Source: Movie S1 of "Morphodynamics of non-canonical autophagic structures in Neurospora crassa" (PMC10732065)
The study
The authors use light microscopy, electron microscopy and electron tomography to describe autophagy-related structures, including vacuoles, in hyphae of this filamentous fungus with and without a carbon source.

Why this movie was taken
It accompanies a figure on the vacuoles of a strain lacking ATG15, whose yeast homologue is a vacuolar lipase that helps break down autophagic bodies, lipids and organelles. The strain (atg15Δ) also expresses eGFP-ATG8, a presumed autophagy marker. In the related figure, mycelium was carbon-starved for 2 h; the movie is assumed to be the same. Living hyphae are filmed, unfixed. The caption says DIC and eGFP, but the first and last frames are a single grey panel that looks like DIC only; whether eGFP appears in other frames is unsure. No structures are labelled. Scale bar 5 µm (in the first frame, not in the last). 160 frames; frame interval and duration are not stated.

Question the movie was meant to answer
What do the vacuoles and their contents look like in living hyphae without ATG15, and how do they behave over time?

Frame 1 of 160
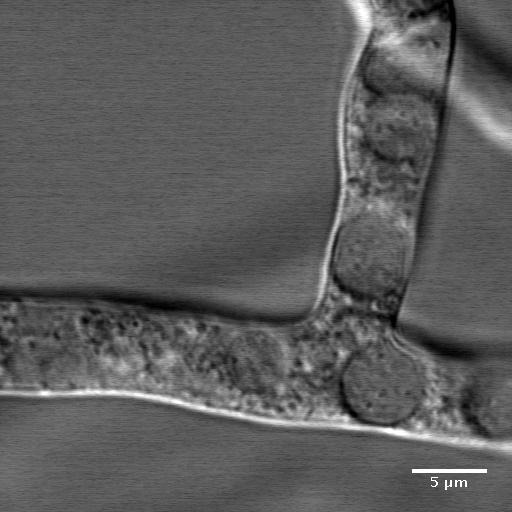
These Neurospora hyphae have probably been recycling their own cytoplasm after about 2 h without carbon, delivering it to large vacuoles that lack a key digestive enzyme. In autophagy as known from yeast, a double membrane decorated with ATG8 encloses cytoplasm and organelles, and its outer membrane fuses with the vacuole. The inner vesicle is released into the lumen as an autophagic body. The lipase Atg15 then breaks the body's membrane so that hydrolases can reach the cargo and return nutrients to the cell. Without ATG15, delivery should continue but bodies should persist, so the movie asks what fills these vacuoles and how it behaves.

A side branch joins a wider hypha here, and both hold granular cytoplasm, probably packed with mitochondria, nuclei and lipid droplets that DIC alone cannot tell apart. Round vacuoles, the clearest about 5 µm across, nearly span the branch and sit at the junction; their smooth outlines suggest intact, turgid compartments. The junction vacuole's lumen is not empty: it contains scattered small particles, and the branch vacuoles look grainier. These are candidate undegraded autophagic bodies, though some may be cytoplasmic granules above or below the vacuole. Particles tumbling freely inside the vacuole boundary would support a luminal location.

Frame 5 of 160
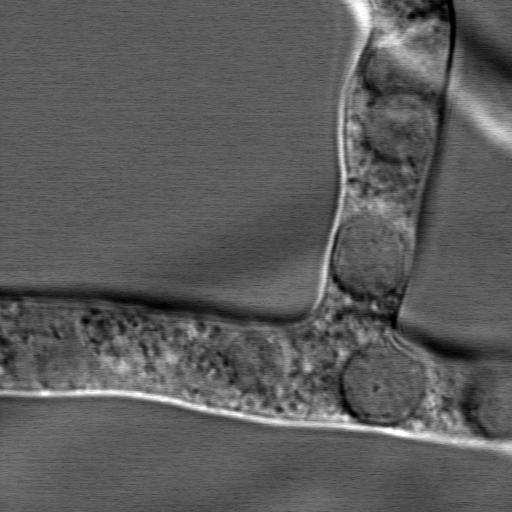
The particles in the junction vacuole are loose in its lumen, which supports the idea that they are vacuole contents and not cytoplasm lying over it. They rearrange from one frame to the next while the vacuole's boundary stays put: several dark particles are scattered through it at first, few are distinct midway, and now one stands out near the centre. Motors and cytoskeleton do not reach into the lumen, so this is probably thermal jostling in a watery sap. Particles also drift through the focal plane, so a drop in visible number does not mean digestion.

Persisting autophagic bodies would fit the loss of ATG15. This movie shows only DIC, but the companion eGFP movie of the same field shows mobile eGFP-ATG8 puncta in this vacuole over the same frames, so part of the wandering load is probably autophagic. Whether the dark particle near the centre belongs to it is unclear. Polyphosphate granules, known to dance in fungal vacuoles, could look the same in DIC.

The cytoplasm outside only shuffles locally, and the large vacuoles hold their places. Bulk streaming, often vigorous in growing Neurospora, is therefore not evident here, and no vacuole fuses or divides.

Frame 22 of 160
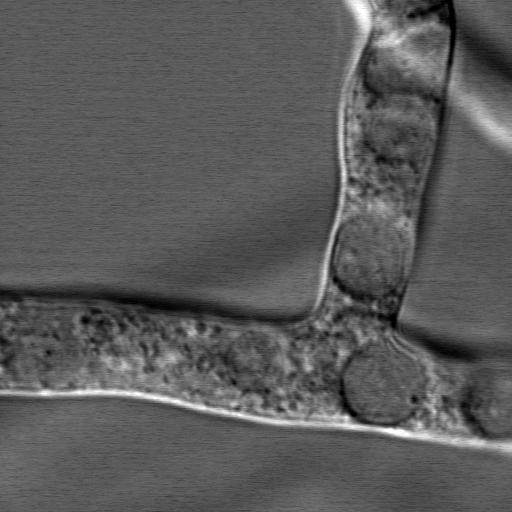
The vacuole contents keep wandering without visibly being cleared or packed together. In the junction vacuole, the central particle is lost from view early on. From about frame 18 a larger dark body appears near the edge facing the wider hypha's continuation and can be followed to the end of the interval, shifting about half a micrometre per frame. The other particles are in new places each frame, so this body moves more slowly, either because it is bigger or hindered by the membrane, or because it is a cytoplasmic granule passing over the vacuole's curved face.

A dark speck also comes and goes in the pale vacuole farther along the wider hypha, so mobile contents are probably not peculiar to one compartment. At roughly 0.4 µm, close to what DIC can resolve, such particles match autophagic bodies isolated from yeast lacking Atg15, which average about 0.38 µm [PMC9700044], but size alone cannot exclude polyphosphate.

The lumen looks sparse in DIC, yet in the companion eGFP movie of the same field it glows about three times as strongly as the cytoplasm and holds several eGFP-ATG8 puncta in most frames. DIC therefore probably shows only part of the load. The vacuoles keep their outlines and positions, with no fusion or visible delivery.

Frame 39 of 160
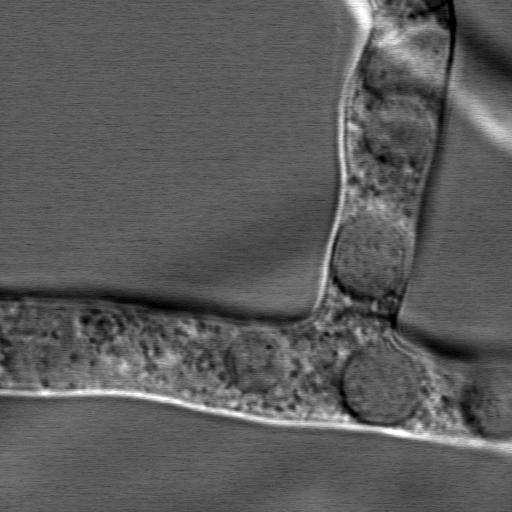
Vacuole contents keep moving without lasting clearance. In the junction vacuole the larger dark body near the rim facing the hypha's continuation stays in view through most frames up to about frame 34, moving some 0.3 to 0.6 µm per frame and up to about 1 µm inside the outline before returning to the boundary. Several fainter specks cross the middle of the lumen midway, then this plane looks almost empty. Such quick reversals fit particles drifting through focus better than breakdown. The rim body is therefore probably one slowly moving object and not repeated chance sightings. The companion eGFP movie shows no extra eGFP-ATG8 at its positions, so it is not clearly an autophagic body; a granule in the cytoplasm, or a different luminal particle, would fit.

The fainter vacuole on the other side of the junction now shows a dark speck, and the branch vacuole has fine, changing specks, so mobile contents are probably widespread. In the eGFP movie all of these vacuoles hold moving eGFP-ATG8 puncta, so some of the contents are probably autophagic.

A small ring-shaped compartment, about 1 µm across, stays wedged beside the branch vacuole. It could be a small vacuole or another organelle; neither its fusion nor any other delivery is visible.

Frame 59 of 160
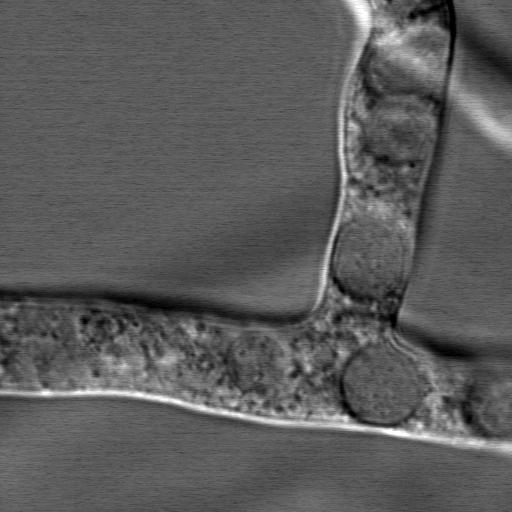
The vacuoles remain stable compartments with restless contents, and the branch vacuole now gives clearer evidence of this. A dark particle, possibly two touching, appears low in its lumen near the end of the interval, then is lost from view while the membrane outline stays put. Diffusion through focus explains such a brief sighting better than digestion. In the junction vacuole, dark and bright specks come and go. They need not be different materials, because one particle can reverse contrast with depth.

The dark spot at the junction vacuole's rim also recurs, but mostly lies on or just outside the boundary, so a cytoplasmic granule touching the membrane now seems at least as likely as a lingering luminal body.

Farther up the branch, two rounded compartments stay closely apposed but separate, so contact alone is not leading to visible fusion. Both are vacuoles, because in the companion eGFP movie both fill with fluorescence and moving eGFP-ATG8 puncta, as the others do. The small ring-shaped compartment also remains beside the branch vacuole, and a stationary eGFP-ATG8 spot lies at its edge in that movie. It could be an autophagy-related compartment waiting in the cytoplasm, though DIC cannot show what it encloses. No delivery or progressive filling is evident.

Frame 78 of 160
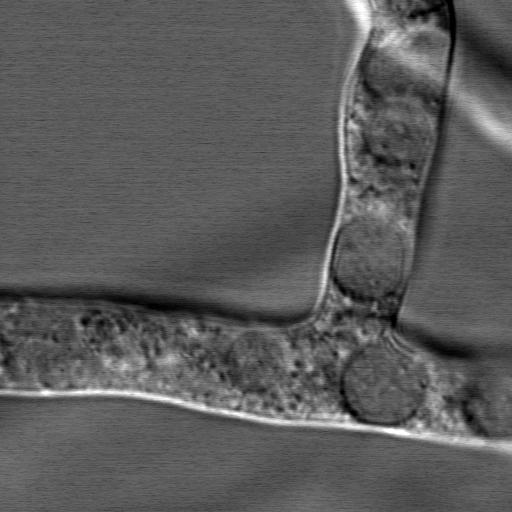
The vacuole sap still behaves as a fluid in which particles roam freely, while the cytoplasm around it holds its organelles far more firmly. Several dark specks are scattered through the junction vacuole early on. Bright ones then appear, the lumen looks nearly empty, one or two dark specks show near the branch side, and bright specks finish the interval. By contrast, a dark granule cluster in the wider hypha and granules below the paired branch compartments stay recognisable throughout. Crowding and cytoskeletal tethering probably confine these organelles, whereas the luminal particles meet little resistance.

Reappearance after near-emptiness argues again for a persisting pool moving through focus rather than breakdown. The branch vacuole also ends with bright specks, so a slight focus change could contribute to the contrast switch. Persistence fits missing ATG15 but does not identify the particles as autophagic bodies.

The paired compartments remain separate, and no fusion, delivery or progressive crowding is visible.

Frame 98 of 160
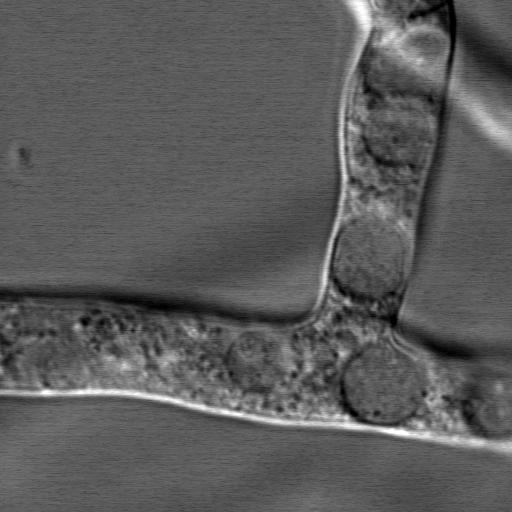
Mobile particles now appear in more of the vacuoles, so a persisting, undissolved load looks like a general feature of these hyphae and not a quirk of the junction vacuole. The fainter vacuole in the wider hypha shows its outline more clearly for part of the interval, with several dark specks, including a close pair, changing places inside it. The lower of the paired branch compartments ends with a rounder outline and a dark speck near its centre, as expected of a vacuole with loose contents.

In the junction vacuole, an elongated dark body shows up briefly in the lumen. It could be two particles touching, or one that moved during the exposure. It is soon lost from view, and a small dark particle ends the interval just inside the opposite-wall side of the boundary. Such brief pairings suggest particles that meet without lasting clumping.

The membranes hold their places, with no fusion or delivery visible. In the companion eGFP movie each of these vacuoles holds moving eGFP-ATG8 puncta, so autophagic bodies are probably among the particles, but polyphosphate may be there too. In the medium outside, a small rod, possibly a bacterium, drifts into view at about frame 85.

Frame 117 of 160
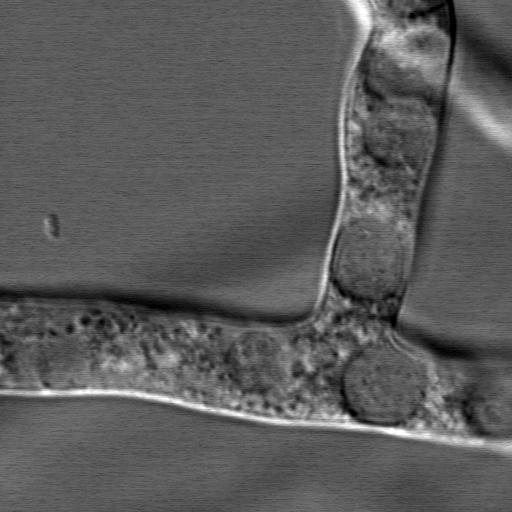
The luminal particles keep sampling the whole junction vacuole, so its sap probably remains a thin fluid with no gel or packed mass holding them. Dark specks start near the lower wall of the wider hypha. One then shows close to the branch side, the lumen looks almost empty, and single specks later stand out in other parts before a few small ones end the interval. Between sightings I cannot track individuals, but this spread argues against lasting attachment to one patch of membrane.

The fainter vacuole briefly shows a short dark streak, again either two particles together or one blurred by motion. A dark speck also appears briefly in the upper of the paired branch compartments, though it could lie over it.

In the wider hypha, the dark granule cluster keeps its arrangement. From about frame 114 a single dark granule appears in the gap between this cluster and a short row of granules alongside the pale vacuole and shifts within it, so the granules briefly look strung out along the hypha. Most cytoplasmic organelles thus stay confined while occasional ones move on their own. No fusion, delivery or accumulation is visible, and DIC alone cannot sort autophagic bodies from other luminal particles.

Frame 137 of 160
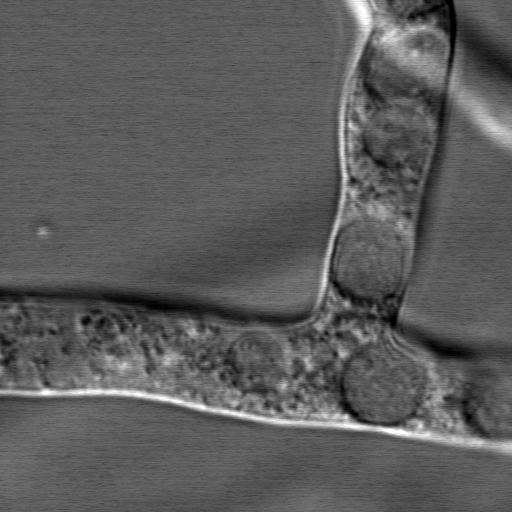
The luminal particles still wander without being cleared, and the rod in the medium outside, 1.5 to 2 µm long and possibly a bacterium, offers a useful comparison. It turns end-on and sideways from one sighting to the next, stays within a region about 3 µm across and ends about 1 µm from where it began. Its mean squared displacement has grown roughly in proportion to time since it drifted into view, as expected of passive diffusion and not of sustained swimming. Jostling is therefore fast enough on this timescale to carry smaller vacuolar particles through focus without any cellular motor.

The junction vacuole shows a bright speck near the branch side, then several dark ones, then little but faint grain. Dark specks in the fainter vacuole give way to brighter ones, so contrast remains a poor guide to identity.

In the wider hypha, the granule cluster keeps its arrangement, while the lone granule beside it comes and goes, so confinement of most organelles is not being lost. The vacuoles stay separate and in place, with no visible fusion, delivery or progressive filling.

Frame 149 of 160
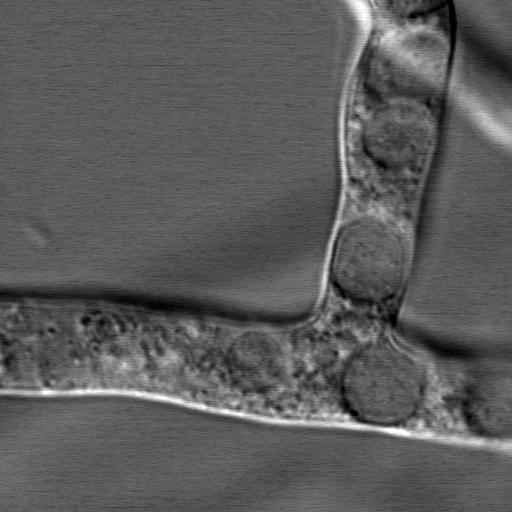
The particle load in the junction vacuole persists and is still free to move. One dark speck shows near its centre, then several are scattered through the lumen with a larger, possibly paired, body among them. These fade, a speck stands out just inside the membrane on the branch side, and the lumen ends faintly grainy. The presumed bacterium outside gives a useful parallel: it fades almost completely, then a rod is seen again close by. If it is the same cell, leaving focus alone can erase an object that was never broken down, and its small net displacement makes swimming less likely.

The branch vacuole and the lower paired compartment end with finer grain and crisper outlines, probably from a slight focus shift rather than new delivery. In the cytoplasm, the granule cluster keeps its place, consistent with confinement there. No fusion or progressive filling is visible. The companion eGFP movie still shows moving eGFP-ATG8 puncta in these vacuoles, so autophagic bodies are probably present, but a given dark particle cannot be assigned to them from DIC alone.

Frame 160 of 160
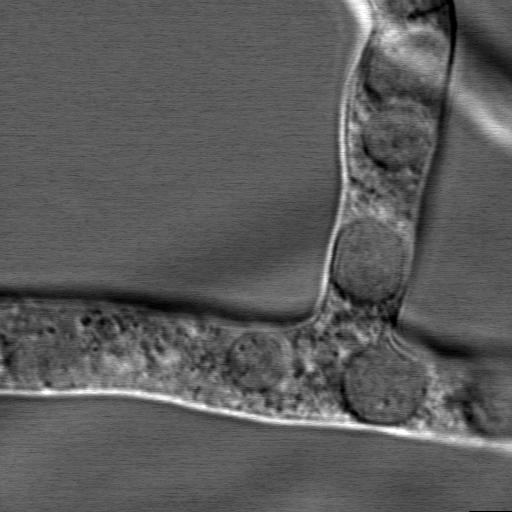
The vacuoles end the movie still holding mobile, undissolved particles, with no sign that any compartment has cleared or filled. The junction vacuole shows dark specks just inside its rim facing the fainter vacuole, then a close pair there, then one nearer the lower wall, and finally a few low in the lumen. The fainter vacuole ends with a clearer round boundary and several separate dark specks inside. Its sharper outline suggests a small focal shift or movement of the vacuole, so the better view of its contents need not mean new delivery. The presumed bacterium fades and is gone by the end, so it probably left the focal plane.

Over the whole movie, persistence and free jostling fit bodies that cannot be opened without ATG15. The companion eGFP movie of the same field supports this: on average, luminal specks of fine to moderate contrast coincide with eGFP-ATG8 in the same frame, so many are probably autophagic bodies. The few darkest ones show no such excess, so polyphosphate or other material remains possible for them. This does not prove a defect, because there is no wild-type comparison here. The cytoplasmic granule cluster is still recognisable, and no fusion or delivery was visible.

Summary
Carbon-starved hyphae are expected to send cytoplasm to vacuoles in autophagosomes. In yeast, the inner vesicles are released there as autophagic bodies, and Atg15 opens their membranes for digestion. Without ATG15, delivery should continue while bodies persist, as reported for the filamentous fungus Aspergillus oryzae [PMC11335778].

The frame interval is unknown, so times are frame numbers. At frame 1 the junction vacuole, just over 5 µm across, holds scattered small particles. By frame 5 they have rearranged inside a steady boundary, as expected for loose contents jostled thermally in watery sap. Throughout, most luminal particles are in new places one frame later and repeatedly fade and return, which fits drift through focus better than digestion. One larger dark body near the junction vacuole's rim moves more slowly and can be followed from about frame 18 to 34. The fainter vacuole in the wider hypha shows a speck at frame 39 and several at frame 160, when its outline is sharper. The cytoplasm confines its granules more firmly: one cluster keeps its arrangement throughout. The large vacuoles hold their places, and no fusion, delivery, clearance or progressive filling is visible.

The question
The movie answers how the vacuoles look and behave. Vacuoles without ATG15 are large, round, smooth-edged compartments with small particles moving freely inside. Frame 1 shows the particles best in the junction vacuole and frame 160 in the fainter one; the sequences up to frames 5, 78 and 117 show the movement. Particles are seen until the end without lasting clearance, but most cannot be followed individually.

This movie is DIC only and cannot identify them. The companion eGFP movie shows the same field, frame for frame: the vacuoles glow about two to three times as strongly as the cytoplasm and hold mobile eGFP-ATG8 puncta from start to end. On average, fine to moderately contrasted DIC specks coincide with eGFP-ATG8 in the same frame, so many are probably autophagic bodies. The darkest particles do not, and could be polyphosphate or other material. Without a wild-type comparison, neither movie can attribute the persistence to loss of ATG15.

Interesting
1. The sap lets particles roam while nearby cytoplasmic granules stay confined. The pattern of specks in most vacuoles is almost unrelated from one frame to the next, whereas the cytoplasm keeps a clear likeness over several frames. This could reflect low lumen viscosity against crowding and tethering outside. I am confident of the contrast, less of its cause. Fast particle tracking with a known frame rate, with and without cytoskeletal inhibitors, would test it.

2. The most conspicuous particles in DIC are not the ones richest in eGFP-ATG8. The lumen looks sparse in DIC, but the eGFP movie suggests that low-contrast bodies are easily missed there. Two kinds of undissolved content may share one vacuole. I am fairly sure that eGFP-ATG8 coincides with the finer specks, and only moderately sure that the darkest particles lack it, because they are few. Imaging with a polyphosphate stain and eGFP-ATG8, comparing wild type, atg15Δ and a mutant that cannot form autophagosomes, would separate them.

3. Two vacuoles in the branch stay apposed without visible fusion, and bulk streaming is not evident. Starvation, tethering without fusion, or mounting could explain this. I am fairly sure of the observation, since both compartments fill with eGFP in the companion movie, but the movie may be short. Longer imaging of fed and starved hyphae with a vacuolar membrane marker would test it.

